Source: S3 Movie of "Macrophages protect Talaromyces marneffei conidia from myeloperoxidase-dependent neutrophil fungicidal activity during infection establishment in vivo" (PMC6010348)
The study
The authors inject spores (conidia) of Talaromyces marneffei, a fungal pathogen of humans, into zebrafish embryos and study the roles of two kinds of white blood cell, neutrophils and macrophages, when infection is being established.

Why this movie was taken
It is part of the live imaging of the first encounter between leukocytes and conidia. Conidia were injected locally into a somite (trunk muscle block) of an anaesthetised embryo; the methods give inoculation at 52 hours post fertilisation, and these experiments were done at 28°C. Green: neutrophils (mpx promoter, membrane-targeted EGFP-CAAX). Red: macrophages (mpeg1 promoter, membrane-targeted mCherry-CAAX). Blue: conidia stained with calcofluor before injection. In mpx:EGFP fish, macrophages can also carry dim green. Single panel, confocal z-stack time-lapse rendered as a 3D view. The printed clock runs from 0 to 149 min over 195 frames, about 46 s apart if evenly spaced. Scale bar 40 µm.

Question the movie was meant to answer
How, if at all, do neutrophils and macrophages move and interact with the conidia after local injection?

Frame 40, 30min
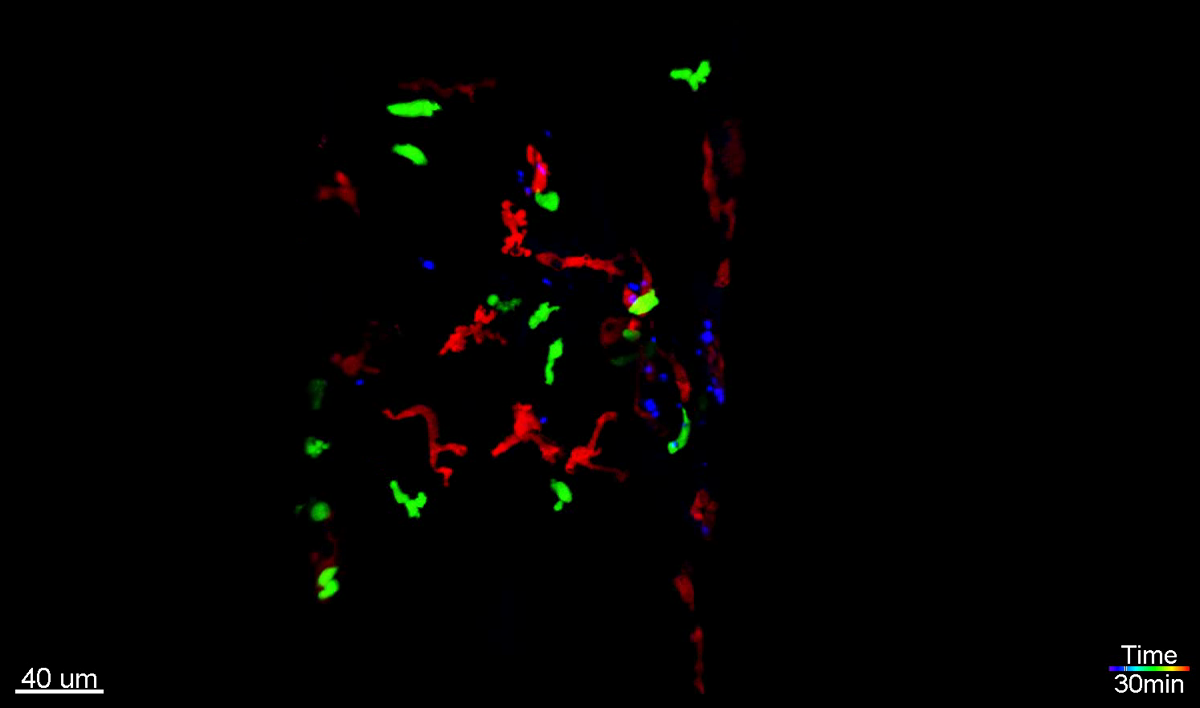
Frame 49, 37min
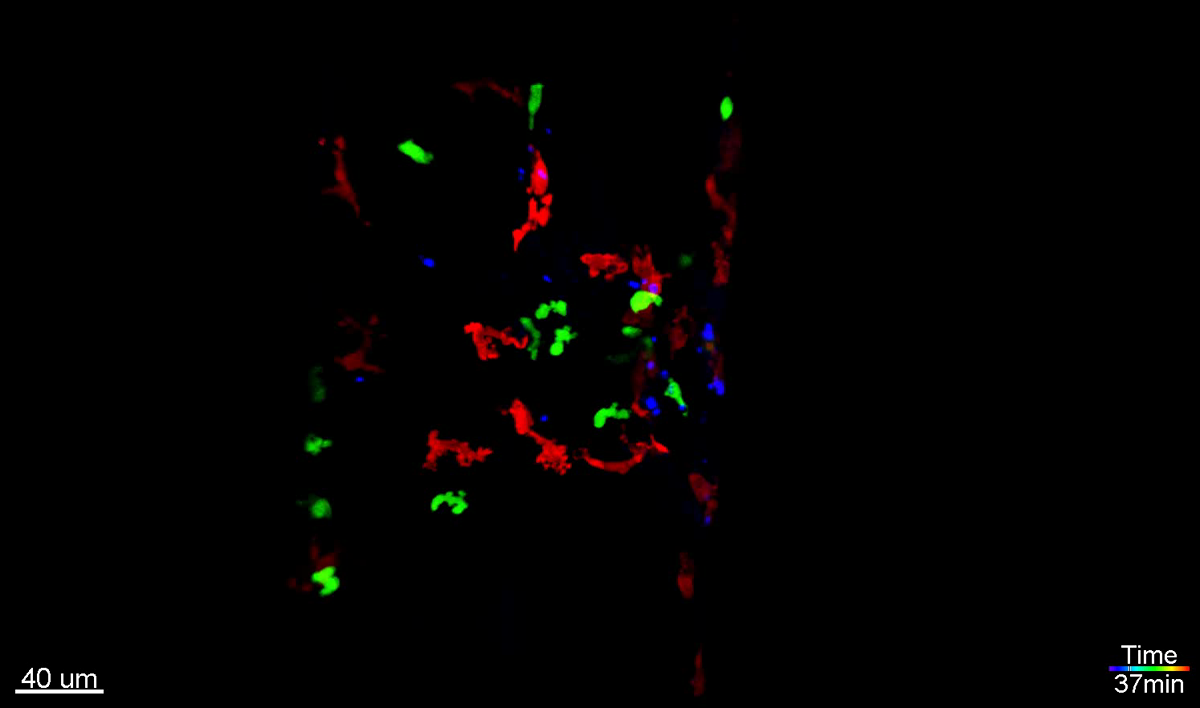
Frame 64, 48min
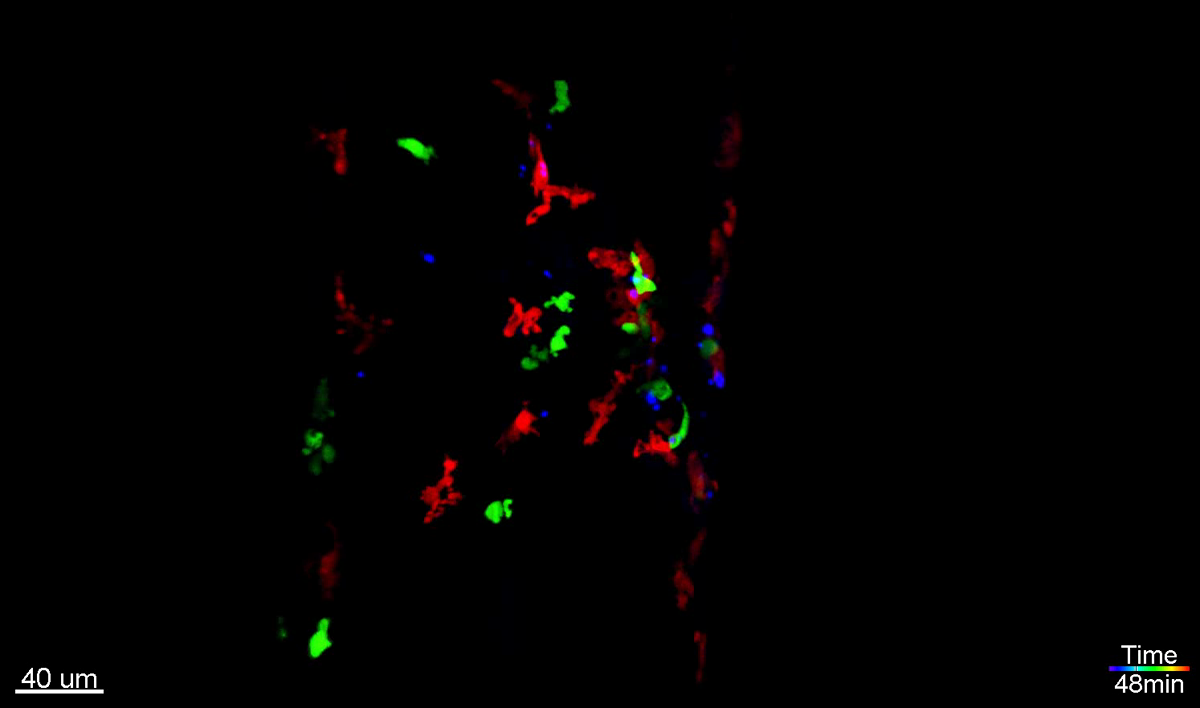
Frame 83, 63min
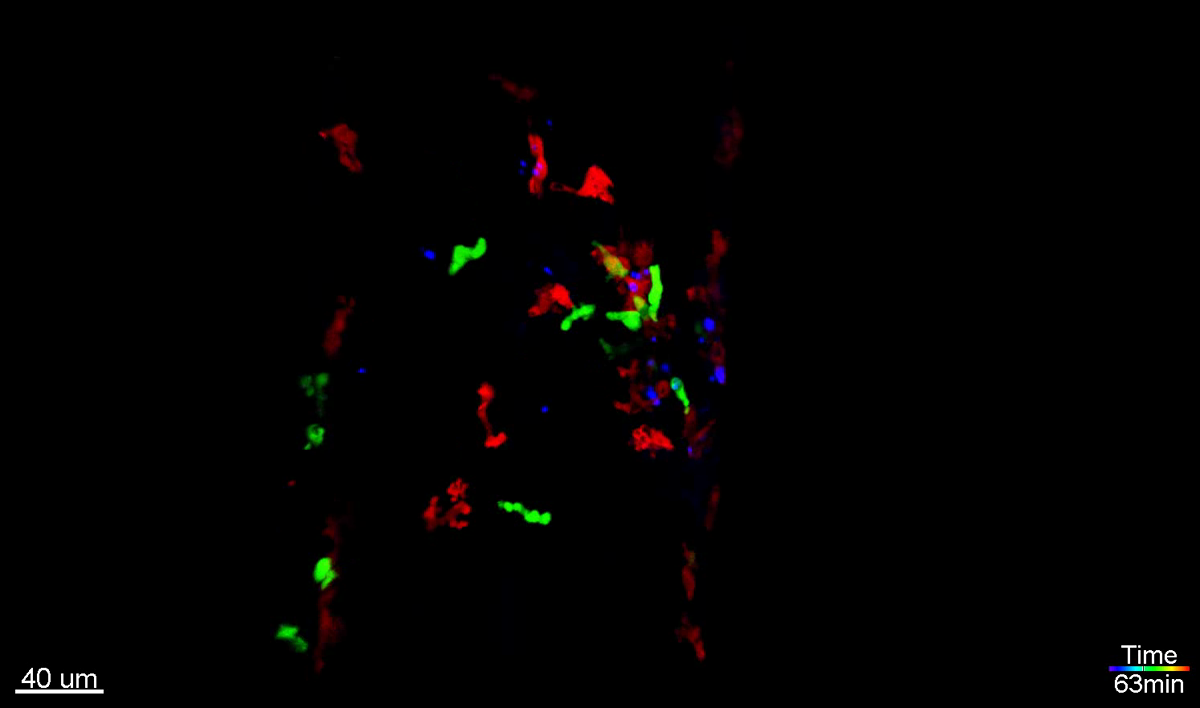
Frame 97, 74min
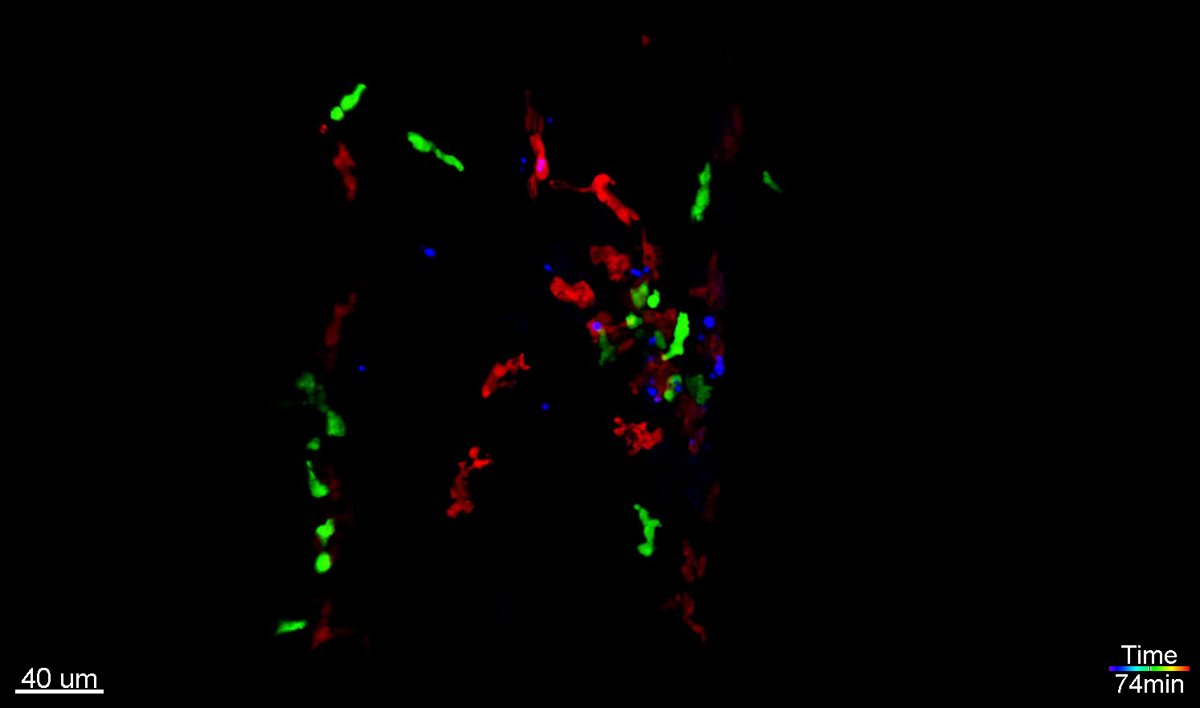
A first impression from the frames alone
A neutrophil rests at one spot, makes a round trip past an isolated conidium, and seems to return to the same spot. Seen: an elongated neutrophil stays in nearly the same place and orientation from about 29 to 51 min. By 55 min it leaves. At 63-68 min a neutrophil lies beside the isolated conidium about 50 µm away, without taking it. By 76 min one is back within a few µm of the first spot, in a similar pose, and rests until about 102 min. The sheets suggest one cell, although another neutrophil is nearby at 72-74 min. Inference: a tissue pocket, unlabelled debris or another local cue may hold neutrophils here, so stopping need not mean fungal contact. The notes treat neutrophils as transient visitors and do not describe this return.

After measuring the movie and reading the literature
A neutrophil leaves and returns on one path
In one infected zebrafish embryo, one neutrophil stayed still for over 20 minutes with no labelled spore in it, travelled about 80 µm towards a lone spore, turned round without visible contact, retraced its route almost exactly and stopped again in the same place and nearly the same pose.

What could not be tested comes first: there is no tissue label, no raw depth and no second embryo, so the cause of this behaviour is open. What is seen is one neutrophil, one round trip and two stops at one place.

The cell is continuous in every frame from about 29 to 158. Corrected for tissue drift, it rested in frames 38-67 (about 28-51 min), moving about 0.2 µm per frame with an almost fixed outline. It then went about 80 µm along a bent route, came within 4.7 µm of a lone conidium in projection, turned, and came back within 0.7 µm of its outward line at 13 of 13 points. It rested again in frames 99-135 (about 75-103 min), on average less than 1 µm from the first position, with 62-79% outline overlap. Later it left the other way, returned and crossed the spot without stopping. Repeated and reversed frames were excluded.

Is it chance? Shuffling the trip's own steps and turns gave so close a return in 10 of 20,000 walks. That assumes free movement and ignores that the event was chosen afterwards from 22 far-moving fragments. Four of 58 automatic track fragments show some return, one with similarly tight retracing; only this one stops twice at the same site. So stops and returns are not rare here, but this combination is.

The likeliest reading is a narrow route already present in the tissue, with a resting place on it. A trail made by the cell, or a local cue, also remains possible. Some measurements weaken every tidy version: the third visit did not stop, the third exit left the route after a few frames, and the other excursion was retraced only to within 3.6 µm at its far end. No second neutrophil was seen to park there, so the idea that the place holds neutrophils is not supported. That a stop need not mean contact with a labelled spore fits this cell, in projection: the lone conidium is missing from S1 and probably lies at another depth.

There is no replicate: S1 and S2 match parts of this same recording. Fig 4C shows the parked cell without remark; Fig 5 and S1-S2 Figs do not plot tracks. The nearest printed idea is retracing over footprints in vitro; guidance by surrounding cells is known for zebrafish neutrophils. What is left as new is one clean example.

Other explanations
1. Self-made trail (gap widened or footprint left by the cell). FOR: exact retracing soon after first passage. AGAINST: the third exit diverges after about 3-4 frames. Same prediction as a pre-existing channel; untested. About 15%.

2. Local cue at the spot (debris, unstained fungus, damage). FOR: two stops totalling about 50 min. AGAINST: crossed without stopping on the third visit; no other neutrophil parks there; nothing visible. A cue alone does not explain the retracing. About 15%.

3. Chance. FOR: the event was picked after looking; 22 of 58 track fragments move more than 30 µm and so could have produced one; 4 of 58 fragments show some return after more than 30 µm (tracks 3, 23, 38 and this one), one of them (track 3) with a median retrace of 0.58 µm; stops of at least 12 frames occur in 19 of 58 fragments. AGAINST: 10 of 20,000 in the shuffle; only this 1 of 58 fragments stops twice at one site with an excursion between. About 12%.

4. Different cells, drift, repeated or reversed frames. AGAINST: checks. About 2%.

5. Out and back paths at different depths that overlie in the view. Not excluded; matching outline makes it unlikely. About 1%.

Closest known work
Nearest: PMC8257581 (opened passages). Cells in vitro leave footprints and move back over previously visited areas, oscillating on 1D lines. Same: retracing. Differs: patterned surfaces, not neutrophils in tissue; no repeated parking site in the passages read.

PMC12889812 (opened passages): zebrafish neutrophils in epidermis, path set by surrounding cells. Differs: no return described.

PMC12140350 (opened passages): first neutrophils open a gap that trailing cells use. Differs: other cells follow; the interface relaxes.

PMC6746390 (opened passages): same fungus and model; leukocyte speeds, slowing on phagocytosis and before shuttling. Differs: slowing tied to conidia.

PMC7604347 (opened passages): larval leukocytes migrate along vessel surfaces. No return in the passages read.

PMC9038224 (opened, one abstract passage): states that tissue neutrophils do not follow predetermined paths; one cell cannot overturn that.

PMC3413999 (abstract only): reverse migration as drift-diffusion.

Left as new: a single in vivo example of a neutrophil retracing a bent route and stopping again at the same site without visible fungus.

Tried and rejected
Rejected: identity swap; repeated or reversed frames; stage drift; engulfed labelled conidium; S1 and S2 as replicates.

Came out against or weakened the reading: loose retracing at the far end of the left excursion and early divergence on the third exit; no stop on the third visit; other out-and-back fragments. Links in those fragments, mostly near margins or the spore cluster, were not checked by eye.

A neutrophil just above shifts left and right along a line in frames 26-42; not analysed. The shuffle test assumes free 2D movement and was not corrected for choosing the event afterwards. A confined random-walk model was not run.

